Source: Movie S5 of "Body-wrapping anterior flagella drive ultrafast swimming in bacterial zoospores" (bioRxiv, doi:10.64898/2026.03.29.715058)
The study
The authors film motile zoospores (roughly spherical, about 1 µm across) of the soil actinomycete Actinoplanes missouriensis, released from sporangia in 25 mM NH4HCO3, to find out how their flagella propel them.

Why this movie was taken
It shows the flagellar filaments on a single zoospore that is immobilized rather than swimming freely. The filaments carry a cysteine-substituted flagellin (FliC S260C) labelled with DyLight 488 maleimide. Which background was used here (ΔfliC, or ΔfliC lacking che clusters 1 and 2) is not stated. Cell body and filaments were imaged simultaneously with a dual-view system. Left: phase contrast (cell body). Centre: fluorescence (flagellar filaments). Right: merge, apparently cell body in red and filaments in green. Total area 6.5 µm × 19.5 µm, so each panel is about 6.5 µm wide. The printed clock runs from 0.0 to 8.2 over 83 frames, about 0.1 per frame; the unit is not printed but is presumably seconds.

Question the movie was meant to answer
How many flagellar filaments can be seen on a zoospore, where on the cell are they, and how do they look and change over time?

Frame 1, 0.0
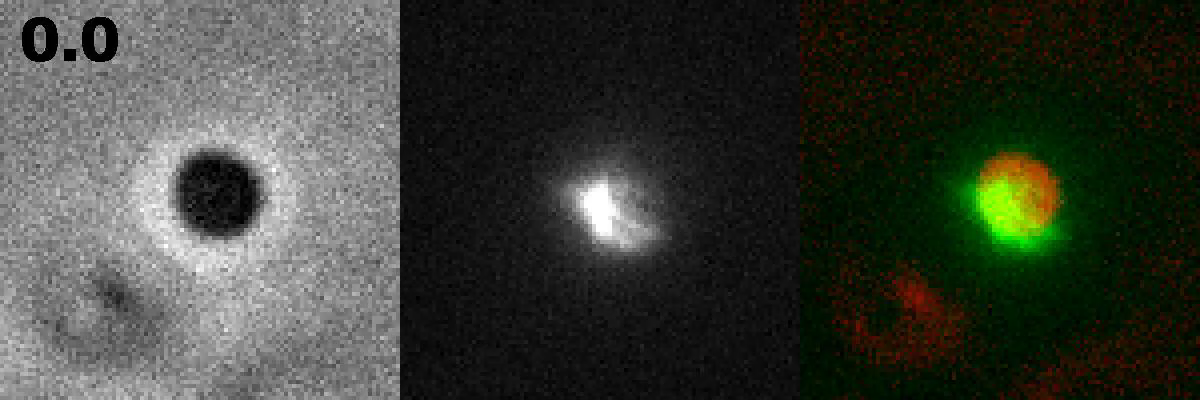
The system is a zoospore of *Actinoplanes missouriensis*, the dispersal cell this soil actinomycete releases when its sporangia are wetted. In bacteria generally, each flagellum is an ion-driven rotary motor in the envelope, joined by a flexible hook to a stiff helical filament built from thousands of flagellins. Rotating that helix pushes on the fluid, and several filaments can work together as a bundle. Here the filaments carry FliC S260C, whose added cysteine binds DyLight 488 maleimide, so the signal reports filaments but not motors or hooks. Holding the cell still should show how many filaments it bears, where they arise and whether they move.

The zoospore is a compact, phase-dark sphere, roughly 1.4 µm across in this image. Its labelled flagellin is strongly one-sided: an intense patch covers about half of the body and spills just past its edge, with a fainter arm curving away from the brightest part, while the opposite side is nearly unlabelled. This suggests filaments gathered on one side, probably short or folded close to the cell. However, a projection cannot separate filaments beside the body from those above or below it. They overlap too much to count, and one frame cannot tell whether they are rotating.

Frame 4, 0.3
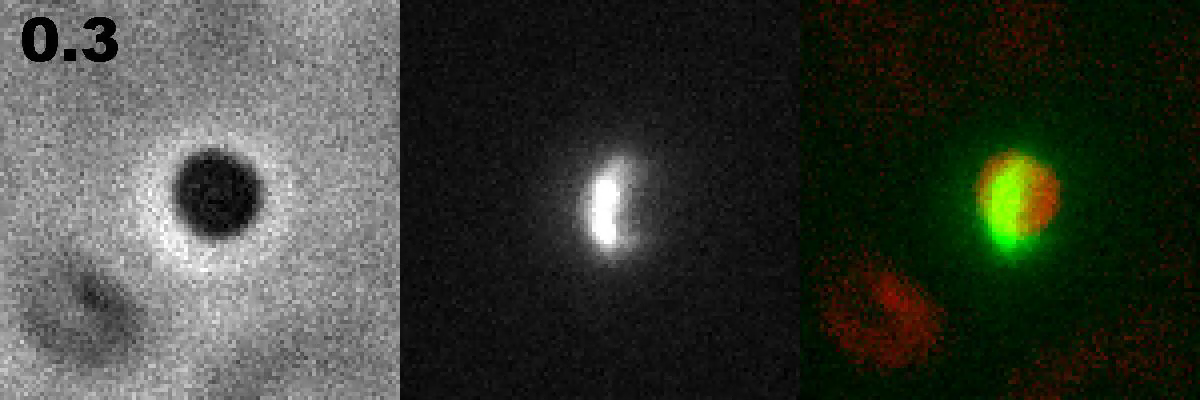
The filaments change arrangement within about 0.3 s while the zoospore body stays in place, so immobilization has stopped travel but not movement of the flagellar system. The labelled FliC begins as an oblique patch, then draws into a compact mass with thin arms on different sides of it by 0.1. By 0.3 it is a narrow crescent across the body, with its ends curving toward the nearly unlabelled side. The separate arms suggest more than one filament, though loops of one curved filament could look similar, so a count is still not possible.

Either the motors are swinging the filaments around a fixed body, or the whole cell is turning on its attachment. A featureless sphere would hide that turning in phase contrast, and if loosely held, a cell this small could turn noticeably by Brownian motion alone. Bacterial flagella commonly spin faster than ten turns per second, so frames 0.1 s apart cannot give the rotation rate or direction.

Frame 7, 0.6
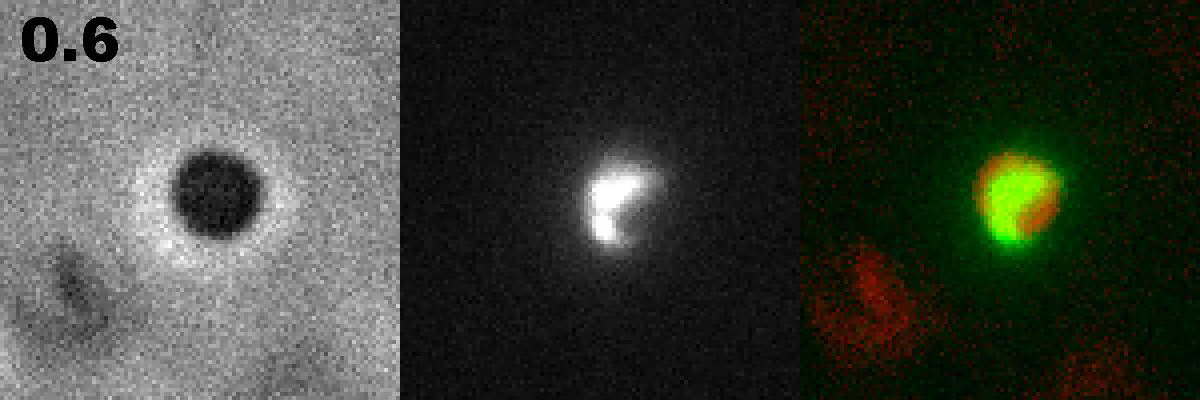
The filaments spread apart and then partly close again while the zoospore body stays put, and they now look like at least two strands or small bundles rooted on the same side. By 0.4 the crescent of labelled FliC has opened into two arms, each running about 1 µm from its own bright spot across the body toward the nearly unlabelled side. By 0.5 one arm has brightened and thickened while the other has faded, and at 0.6 the fainter one is a short hook.

The bright side holds its position throughout, which weakens the idea of the cell simply turning in the image plane. Unequal changes in the arms fit filaments moving separately, probably driven by their own motors, though rocking of the cell could tilt one arm out of focus. The arms hug the body rather than trailing behind it, so these filaments are probably short or wrapped close. A spinning helix could blur into such a band, so rotation remains unresolved, as does an exact count.

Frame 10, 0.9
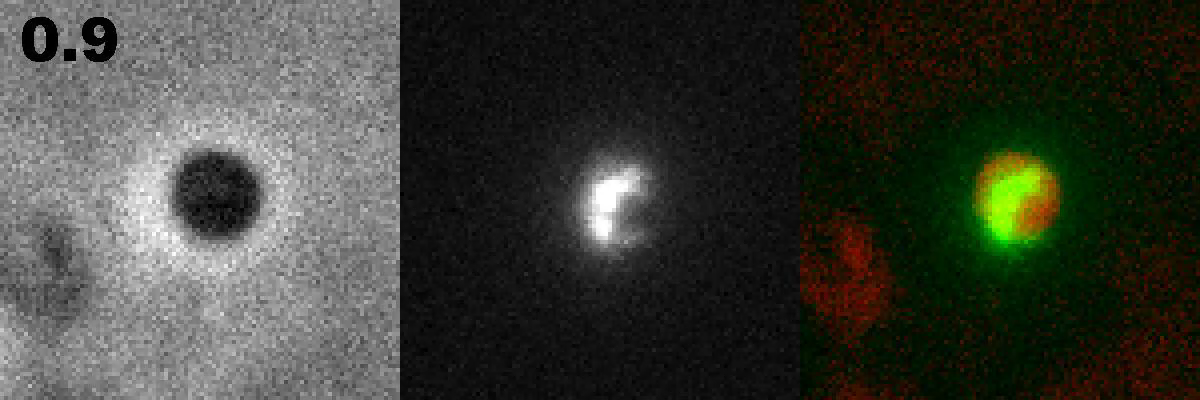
The filaments close up and open again within 0.3 s, so the two-armed arrangement is a recurring state of moving filaments, not a one-way rearrangement. By 0.7 the short hook of labelled FliC has gone, leaving one curved band. At 0.8 the longer arm has also drawn in, making a compact, upright mass on the same side of the zoospore. By 0.9 the two arms again reach toward the nearly unlabelled side, one bright and one faint, resembling the open form at 0.4.

An arm that vanishes and returns this fast has almost certainly moved or tilted out of view, since growing new filament takes far longer. The persistent bright side supports filaments rooted in one region. Motor-driven swinging is the likely cause, but rocking of the cell remains possible, and the 0.5 s between open forms may be a sampling effect of faster rotation. Because the arms join in a continuous C, "at least two strands" remains tentative.

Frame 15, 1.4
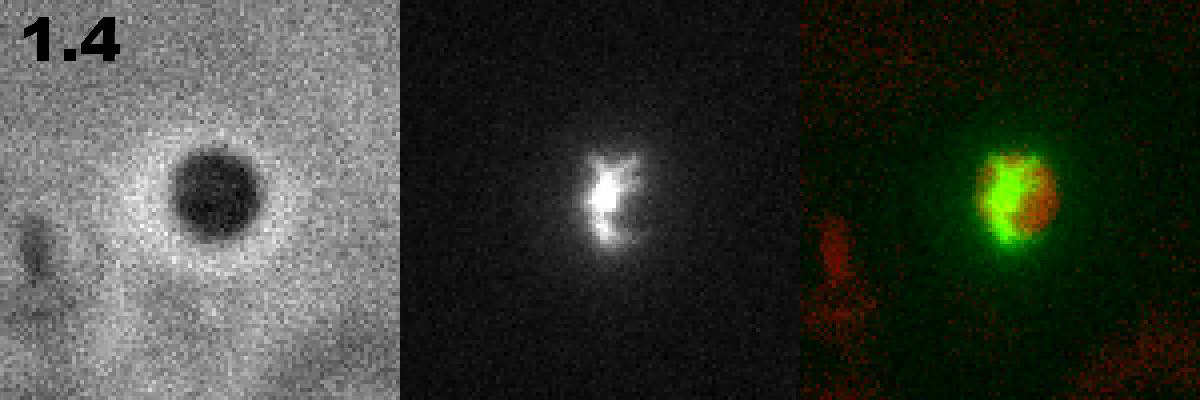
The filaments stay open but keep changing, then splay into more ends than before, which strengthens the case for several filaments. From 0.9 to 1.1 the labelled FliC keeps a C-shaped outline while its arms change direction and brightness from frame to frame, so the 0.5 s spacing noted earlier is not a steady period. At 1.2 the brighter arm swings obliquely across the zoospore body. By 1.3 its outer end has split into two prongs, with a shorter, dimmer arm just below them pointing toward the weakly labelled side. All three are still present at 1.4, while a separate curved arm persists at the other end of the mass.

Flagellar filaments do not normally branch, so four ends point to at least two filaments, crossing or partly bundled near their bases, and to as many as four if each end belongs to its own filament. The persistence of these ends across two frames suggests slower repositioning, perhaps by hindered or intermittently turning motors, although sampling could hide fast rotation. The body stays in place and its far side remains weakly labelled, again favouring one-sided attachment.

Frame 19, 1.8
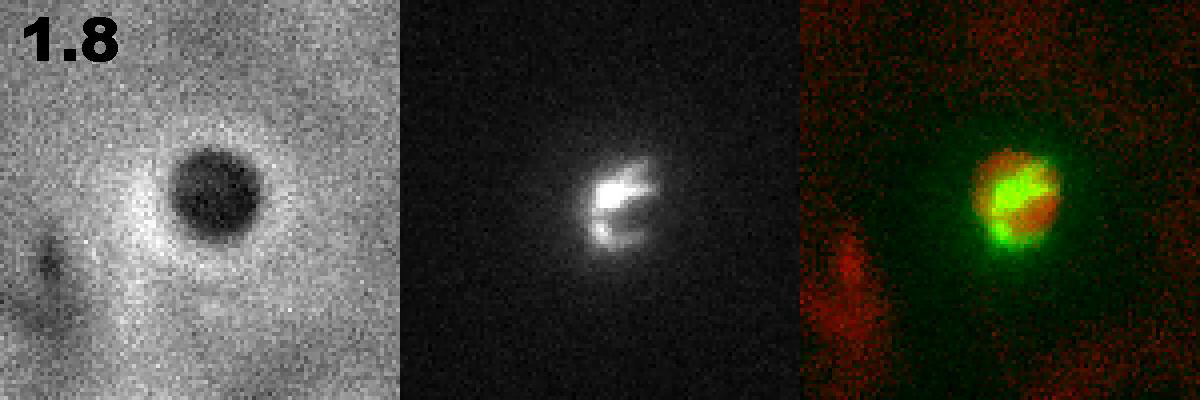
The filaments gather into one oblique band and then separate again, and the separation gives better evidence for distinct filaments or bundles. The two prongs at 1.4 draw together through 1.5, and by 1.6 to 1.7 the labelled FliC forms a bright arm crossing the zoospore body, with a short hook at its other end. By 1.8 the mass has opened into a bright arm, apparently forked toward its tip, and a dimmer hooked arm. A darker gap now lies between their bright starting points, so the continuous C seen earlier was probably overlap.

The three ends now distinct fit at least two filaments, possibly three, all arising from the same side, and a further one could lie within the oblique band; a loop passing out of focus could still mimic the gap. The change from one frame to the next is modest through most of this interval, which suggests slow repositioning by stalled, hindered or surface-caught filaments, though sparse sampling could produce the same impression. The body stays in place, but its tilting remains possible.

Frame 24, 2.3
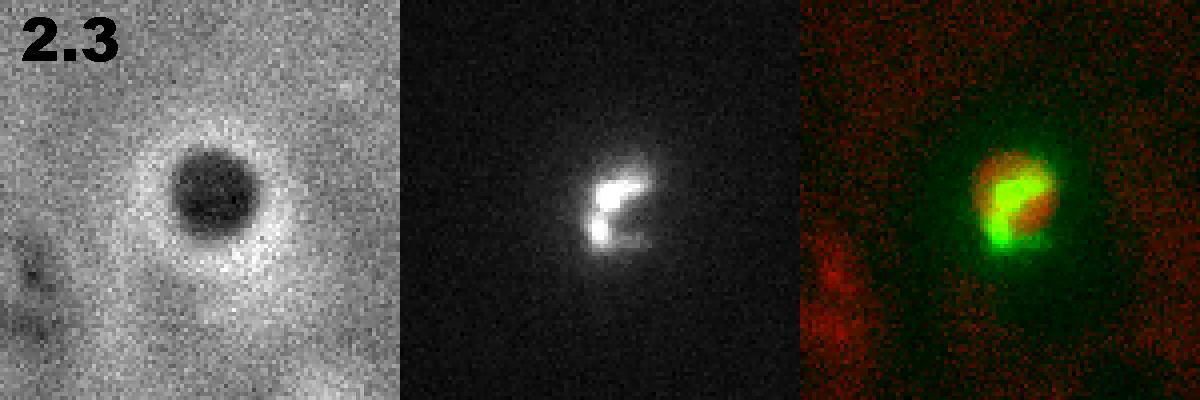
The filaments settle into their longest steady spell so far, holding nearly the same open form for about 0.4 s before shifting slightly. From 1.8 to 2.2 the labelled FliC keeps a forked arm across the zoospore body and a shorter hook below it, both extending from the same side. By 2.3 the fork is no longer resolved, and the hook has become a thin foot reaching toward the weakly labelled side.

Freely spinning filaments would probably blur or change shape between frames, so this persistence suggests stalled, paused or surface-caught filaments, though rotation in step with the sampling could mimic it. It also shows that the body is not tilting much here, so any rocking must be intermittent.

Three ends recurring in a stable form strengthen the case for at least two filaments, perhaps three. The gap at 1.8 closes by 2.0 and reappears at 2.3, so it is weaker evidence for separate bases than I suggested.

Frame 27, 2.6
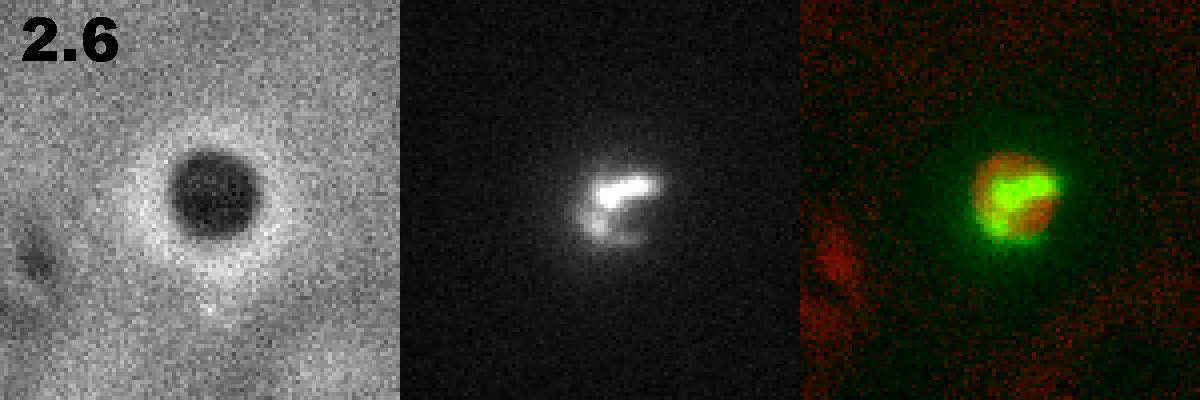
The filaments resolve into their clearest pair of arms yet, then change unequally, which favours at least two separately moving filaments or small bundles. At 2.4 the lower hook of labelled FliC has become a brighter curved band, while the upper arm still shows a faint side prong. By 2.5 both arms are nearly straight, about 1 µm long, and diverge in a V from neighbouring points on the same side of the zoospore. By 2.6 the upper arm is still bright and has swung slightly, whereas the lower has dimmed and regained its thin foot.

The switch between straight and hooked forms would fit a short helical filament turning about its axis and presenting different projections, though bending or tilting could do the same. A rigid body rocking could also affect the arms unequally, so it is not excluded. The narrow gap at 2.5 partly restores the case for separate bases. The third end is not distinct at 2.5 or 2.6, so three filaments remain uncertain.

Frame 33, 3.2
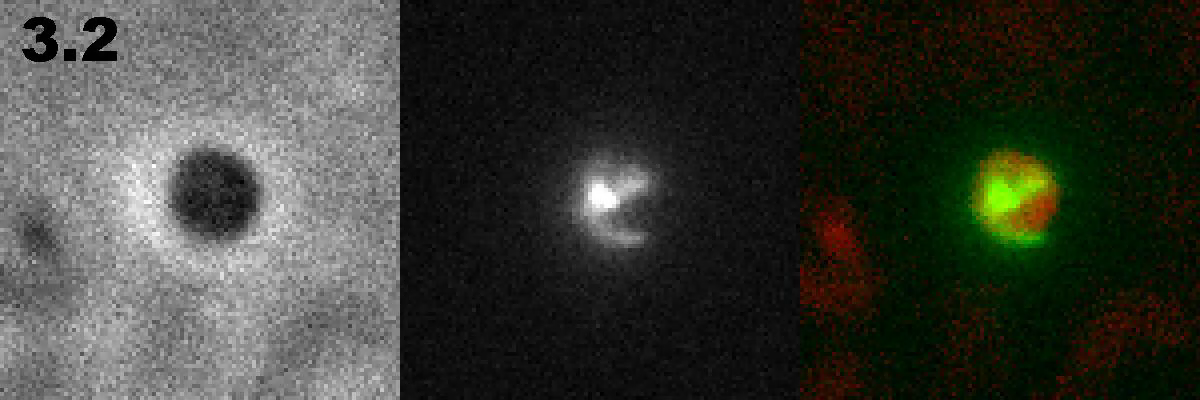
The filaments now hold one open form for longer than around 2.0, though less completely still. From 2.6 to 3.1 the upper arm of labelled FliC keeps nearly the same direction and length, while small shifts of brightness continue and the lower hook changes modestly. Such persistence would be hard to reconcile with free, continuous rotation unless it were in step with the sampling, so these filaments are probably stalled, paused or caught on the surface.

By 2.9 a compact bright spot stands out near the base of the upper arm. It remains at 3.2, when the arm beyond it abruptly dims and broadens but the lower hook persists. The spot is probably where filaments overlap or one points along the viewing axis, and the arm has probably tilted out of focus or blurred by moving during the exposure. That selective change again favours at least two filaments, though cell rocking could contribute. Both arms now converge near the spot, so one-sided attachment holds, but separate bases remain unresolved.

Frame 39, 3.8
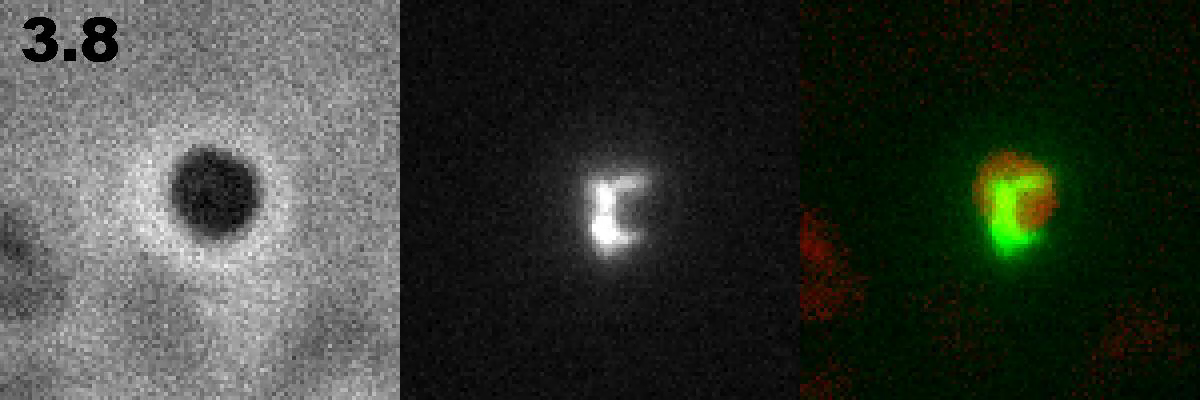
The quiet spell ends, and most of the flagellar system moves while only the lower foot's tip holds nearly still. Labelled FliC spreads below the zoospore body at 3.3, gives way at 3.4 to a faint arm projecting outward past the bright side, and reappears below at 3.5 as the upper arm fades into a diffuse fan. At 3.6 the upper signal is bright and steep and reaches past the body's edge. It draws back at 3.7, and by 3.8 an upper arm again slants across the body while the brightest signal has moved to the bottom.

This pattern would fit one or more mobile filaments swinging about their bases beside one that is paused or caught, probably driven by their motors, with the fan being a filament that moved during the exposure. The three directions at 3.4 are good evidence for a third filament, though a bend or loop remains possible. Rocking of a rigid cell explains a steady foot beside such large movements less well.

Two bright spots at 3.5 to 3.7 may mark neighbouring bases or overlaps. The outward arm shows that not every filament always hugs the body, as I suggested earlier. Rotation rate remains unresolved.

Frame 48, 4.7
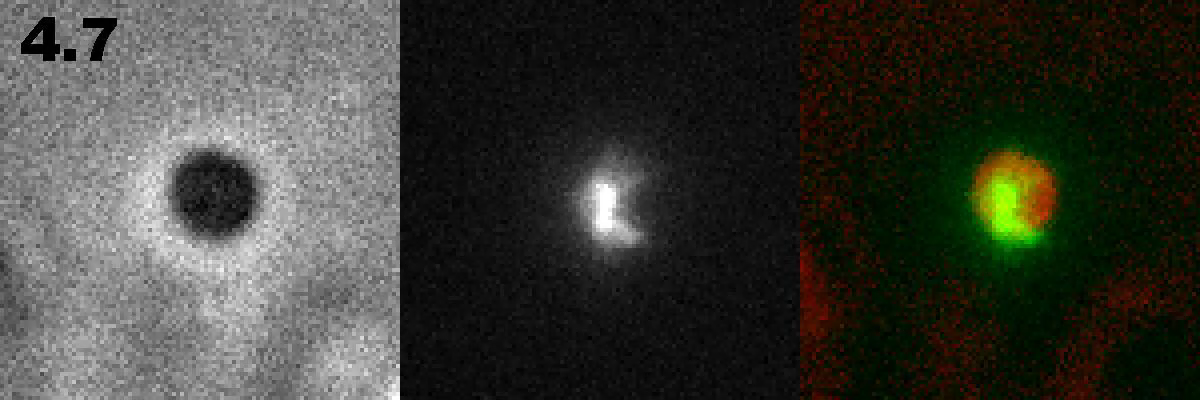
The filaments return to a nearly steady arrangement for most of this interval, so the movement noted at 3.8 is intermittent. From 4.0 to 4.6 the labelled FliC keeps an upper arm and a lower foot across the zoospore body, plus a short tail projecting about 0.3 µm past the body's edge beside the foot. At 4.2 and again at 4.5 to 4.6 the upright part also ends in its own short stub beside the upper arm, making four ends. The repeated pattern strengthens the case for a third filament and allows a fourth, although the stub and tail could be two ends of filaments crossing the arm and foot.

By 4.7 the upper arm has dimmed and broadened and the tail is no longer distinct, while the upright bright part and the foot remain. The upper arm behaved similarly at 3.2, suggesting repeated pausing and release, probably motor-driven, though tilting out of focus remains possible. The diffuse fluorescence near the cell at 4.1 to 4.2 is probably another labelled object passing out of focus, not part of this zoospore.

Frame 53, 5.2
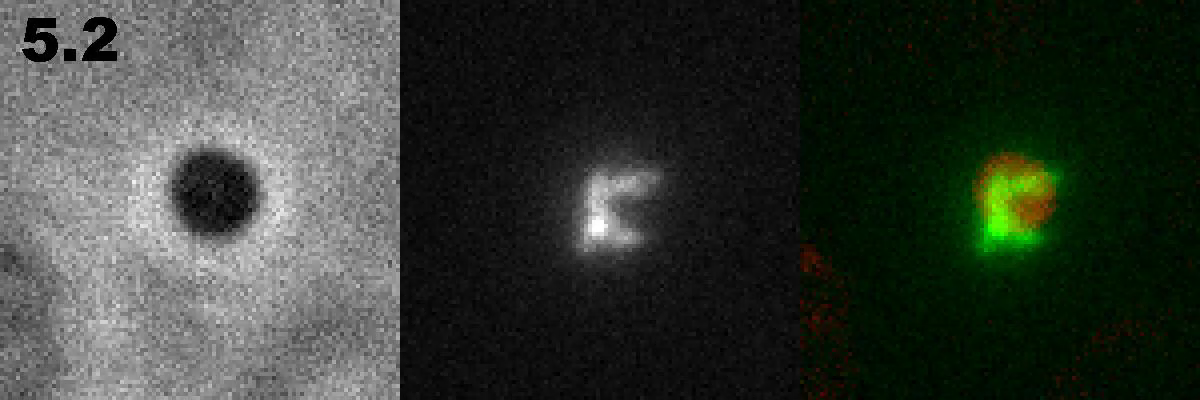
The upper part of the flagellar system swings while the lower part stays nearly still, the clearest sign yet that the filaments move independently. At 4.8 the upper arm of labelled FliC is bright and steep. It breaks up at 4.9 and is a faint fan by 5.0, then re-forms at 5.1 as an arm slanting across the zoospore body, its tip just past the far edge. Meanwhile the lower foot and the bright spot at its base persist, and the short tail returns from 5.0. Rocking of a rigid cell should have moved both parts, so a motor-driven upper filament beside a paused or caught lower one is more likely.

At 5.1 a dim gap separates the upper strands from the lower group, supporting neighbouring but distinct bases, although it has closed by 5.2. The upper strand also carries a short prong, again giving four ends. These could be as many as four filaments, or two that cross with both ends showing, so the ends alone do not fix the count.

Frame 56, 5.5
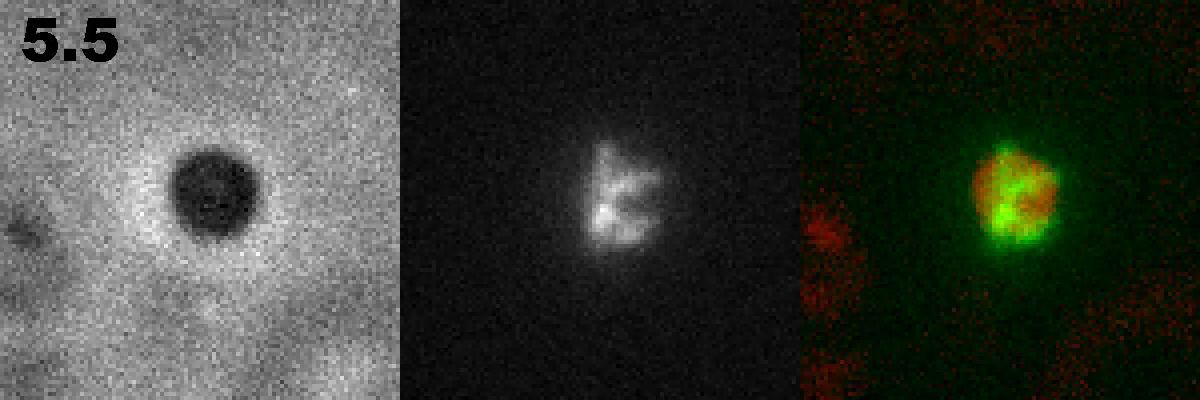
The lower filament or bundle now moves while the upper arm's tip holds nearly still, the reverse of the pattern at 4.8 to 5.2. At 5.3 the lower foot of labelled FliC almost vanishes, leaving a stub below the bright spot, while the upper arm is at its sharpest. By 5.4 the foot has returned as a curved hook, and the bright spot has dimmed. If either part can move while the other holds, rocking of a rigid cell is a poorer explanation than separate, intermittently turning motors. The lower filament is therefore not permanently caught, although the upper tip may now be.

By 5.5 a third arm points up past the zoospore's edge, distinct from the arm across the body and from the lower hook, and a faint stub remains below the bright spot. This is among the clearest forms with three arms and a possible fourth end, so three or four filaments look plausible, but one frame cannot exclude two crossing filaments. All the arms still spread from the same side of the body.

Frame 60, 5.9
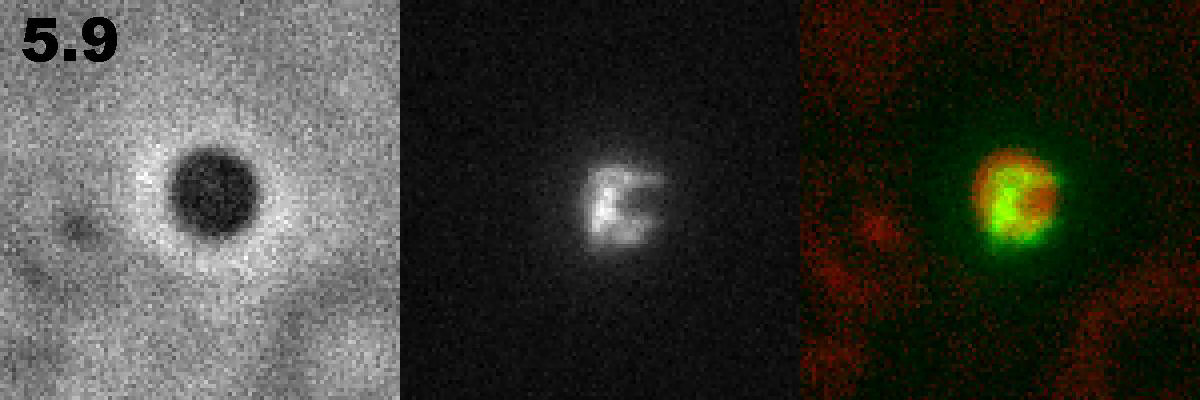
One part of the flagellar system moves quickly, then the whole arrangement holds nearly steady. The third arm of labelled FliC, pointing past the zoospore's edge at 5.5, has shortened by 5.6. By 5.7 it no longer projects, and signal instead fills the corner between the bright base and the upper arm. The upper arm's tip and the lower hook stay almost in place. The mobile filament has probably swung down against the body or alongside the upper arm, although tilting out of focus could also hide it.

From 5.7 to 5.9 the filaments keep a C shape, open toward the weakly labelled side, with only small brightness changes. This again suggests paused or caught filaments, unless rotation matches the sampling. The selective loss of one arm weakens the case for whole-cell rocking and modestly supports a third filament. However, the joined C could still be two overlapping filaments, so the count remains anywhere from two to four.

